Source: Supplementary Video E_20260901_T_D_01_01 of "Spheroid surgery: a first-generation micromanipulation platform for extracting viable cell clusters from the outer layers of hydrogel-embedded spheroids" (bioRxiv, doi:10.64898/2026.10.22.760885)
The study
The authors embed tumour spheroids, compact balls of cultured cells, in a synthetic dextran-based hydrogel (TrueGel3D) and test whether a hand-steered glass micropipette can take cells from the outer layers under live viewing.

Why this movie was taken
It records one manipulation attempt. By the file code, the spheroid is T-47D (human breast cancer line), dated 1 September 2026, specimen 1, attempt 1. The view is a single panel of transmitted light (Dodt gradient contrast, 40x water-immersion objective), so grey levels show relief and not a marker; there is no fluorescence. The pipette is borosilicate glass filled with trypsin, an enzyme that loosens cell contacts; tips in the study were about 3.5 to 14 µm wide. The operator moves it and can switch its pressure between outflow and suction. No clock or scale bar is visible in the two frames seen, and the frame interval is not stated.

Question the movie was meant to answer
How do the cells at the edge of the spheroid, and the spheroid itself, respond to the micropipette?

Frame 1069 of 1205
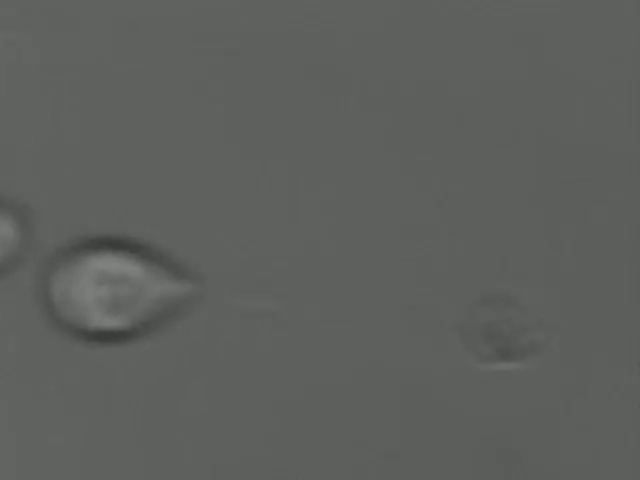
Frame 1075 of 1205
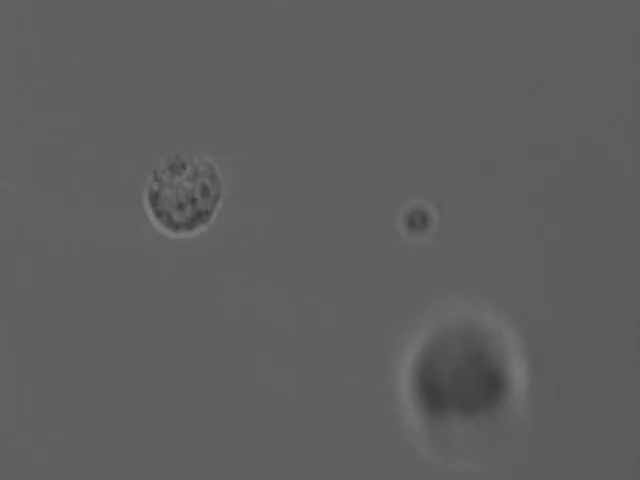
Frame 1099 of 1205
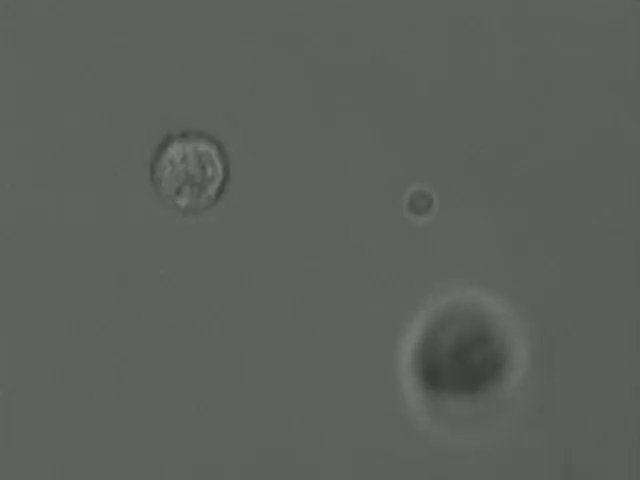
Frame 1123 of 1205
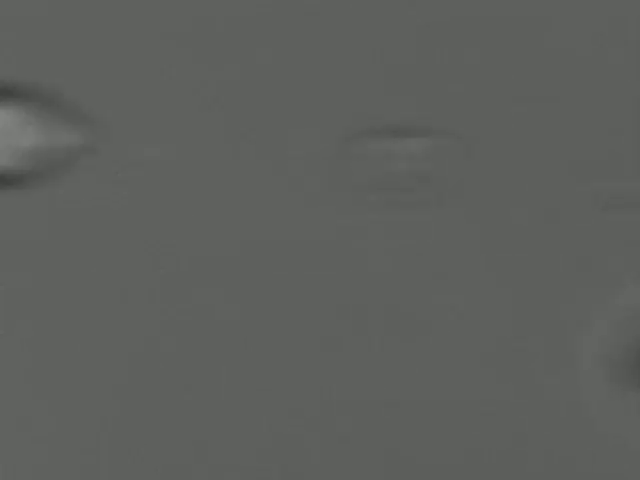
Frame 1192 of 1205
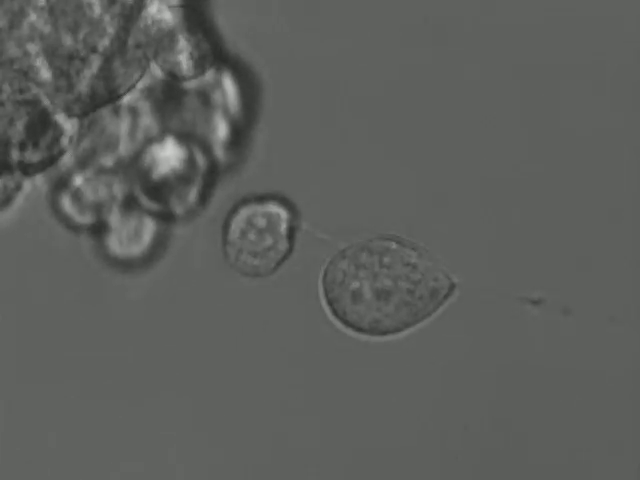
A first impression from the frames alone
One continuous fibre may run along the chain, with cells hung on it rather than joined end to end. Seen: a straight line leaves the smaller cell's corner, and the close-up shows a second thin contour beside the teardrop's border that converges on its point, where the beaded thread begins. The cells and thread lie roughly along one line leading out from the wound. Inference: if this is one strand passing over the cell surface, a simple membrane tether drawn from one cell is less likely than a shared surface coat, matrix or DNA fibre peeled off the spheroid. That would also explain why several cells left as a string. A diffraction fringe of the cell border could imitate the second contour, but a fringe should not continue off the cell as a line to its neighbour.

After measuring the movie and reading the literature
Probably two separate threads, not one fibre
In this one string of tumour cells, the thin lines on either side of a teardrop-shaped cell are best read as two separate threads left where touching cells parted at different times, because the contour said to join them fades before it reaches the first thread.

When the pipette pulled cells from the T-47D spheroid, they came away as a short string: a compact cell, a large cell that became teardrop-shaped, and a doublet on the tip. The first reader saw a line between the compact cell and the teardrop, a second contour along the teardrop's border, and a beaded thread at its point, and proposed one fibre with cells hung on it. This is one chain in one movie. The decisive test, cutting a strand, cannot be run, and nothing is stained.

The parts are real. The strand is present in 13 of 13 fitted stills, 5.4-6.8 grey levels above a background SD of 0.1-0.3. A second contour lies about 1.4 um outside the upper-right border and converges on the point. The beaded thread is clear.

They were not seen to join. The contour fades by about 80-95 degrees, while the strand meets the border at about 138-140, leaving about 9 um without a line. The contour's left end is not sharp. The strand aims into the cell body, and the gap holds more than one strand. A bent fibre out of focus is not excluded.

History weighs against one fibre. One of the two links is seen forming: the apex thread appears as the doublet is drawn from the teardrop at 742-754. Its later signal, at 763-784, is weak and was followed by eye. Meanwhile the compact cell still touches the teardrop at the other pole, and no second contour is seen at 751 or 784. The second link was not seen forming; its gap and strand first appear at 958-961. So the two links arose at different times. Threads or drawn-out points also appear in three of four other movies, by eye.

The contour's nature is open. A fringe is my first choice, at about 60%: similar parallel contours line spheroid edges at 136 and 274 and in Fig. 3a. Against that, through the focus sweep it faded without clearly shifting. A gel-tunnel wall or another cell edge remains possible; the paper mentions a tunnel left by the capillary.

Whether the threads are membrane, DNA or matrix is untested. Fig. 4 shows a filament in the DRAQ7 channel of another specimen, but it seems fixed in the gel and may be dye in a track.

The passages read, all four figures and Supplementary Note 1 do not describe the threads. Thin tethers between carcinoma cells (PMC5862898) and beaded membrane tubes are known. The single fibre is not supported, and what remains is ordinary.

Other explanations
1. One continuous fibre over the cell (reader's reading): about 7%. For: rough alignment; contour meets the apex; contour position steady with focus. Against: about 9 um of border without a line, strand aims elsewhere, several strands in the gap, different times of appearance, no contour at 751-784. A bent fibre out of focus over the cell is not excluded.
2. The contour is a gel-tunnel wall or a real cell edge at another depth: about 35% for the contour alone; compatible with two separate threads. For: steady position with focus; the paper mentions a tunnel left by the capillary. Against: similar multiple contours at other edges.
3. Threads are DNA or matrix rather than membrane, still separate: about 15%. For: Fig. 4 shows a faint curved filament in the DRAQ7 channel by another cluster. Against: it seems fixed in the gel while the cluster moves (by eye), as dye in a track would be; HeLa, other specimen.
4. Compression or display artefact for the strands: about 2%; they recur in several focus planes.

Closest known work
Nearest opened: PMC5862898 (passages): 4T1 mammary carcinoma cells joined by thin membrane tethers, each extending from one cell and attached to neighbours by E-cadherin-rich adhesions. Same: thin links between separating carcinoma cells. Differs: cells migrate on their own, tethers are stained, no pipette or trypsin. Left as new: only that threads appear when a pipette parts T-47D cells in a gel, an expected case.
PMC13237313 (opened, passages): review naming cell dislodgement as a route to thin tubes. Differs: separation here is forced, composition unknown.
PMC7018976 (opened, passages): theory of beading of membrane nanotubes. Same: beads on a thread. Differs: no experiment of this kind.
PMC8230032 (search abstract only, not opened): tethers drawn from neutrophils, including by micropipette.

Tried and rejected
Straight-line fit of the beaded thread: slopes 0.04-0.43 with mostly low r, not used. Unregistered normal profiles across the upper border: not comparable between stills, replaced by registration on the lower border. Averaging 1157-1192: mixes focus planes and makes false contours. Polar segmentation failed at 1171-1186 and 1204. The fringe-moves-with-focus test was indecisive. Searches on DNA strands and on spheroid micromanipulation found nothing closer.

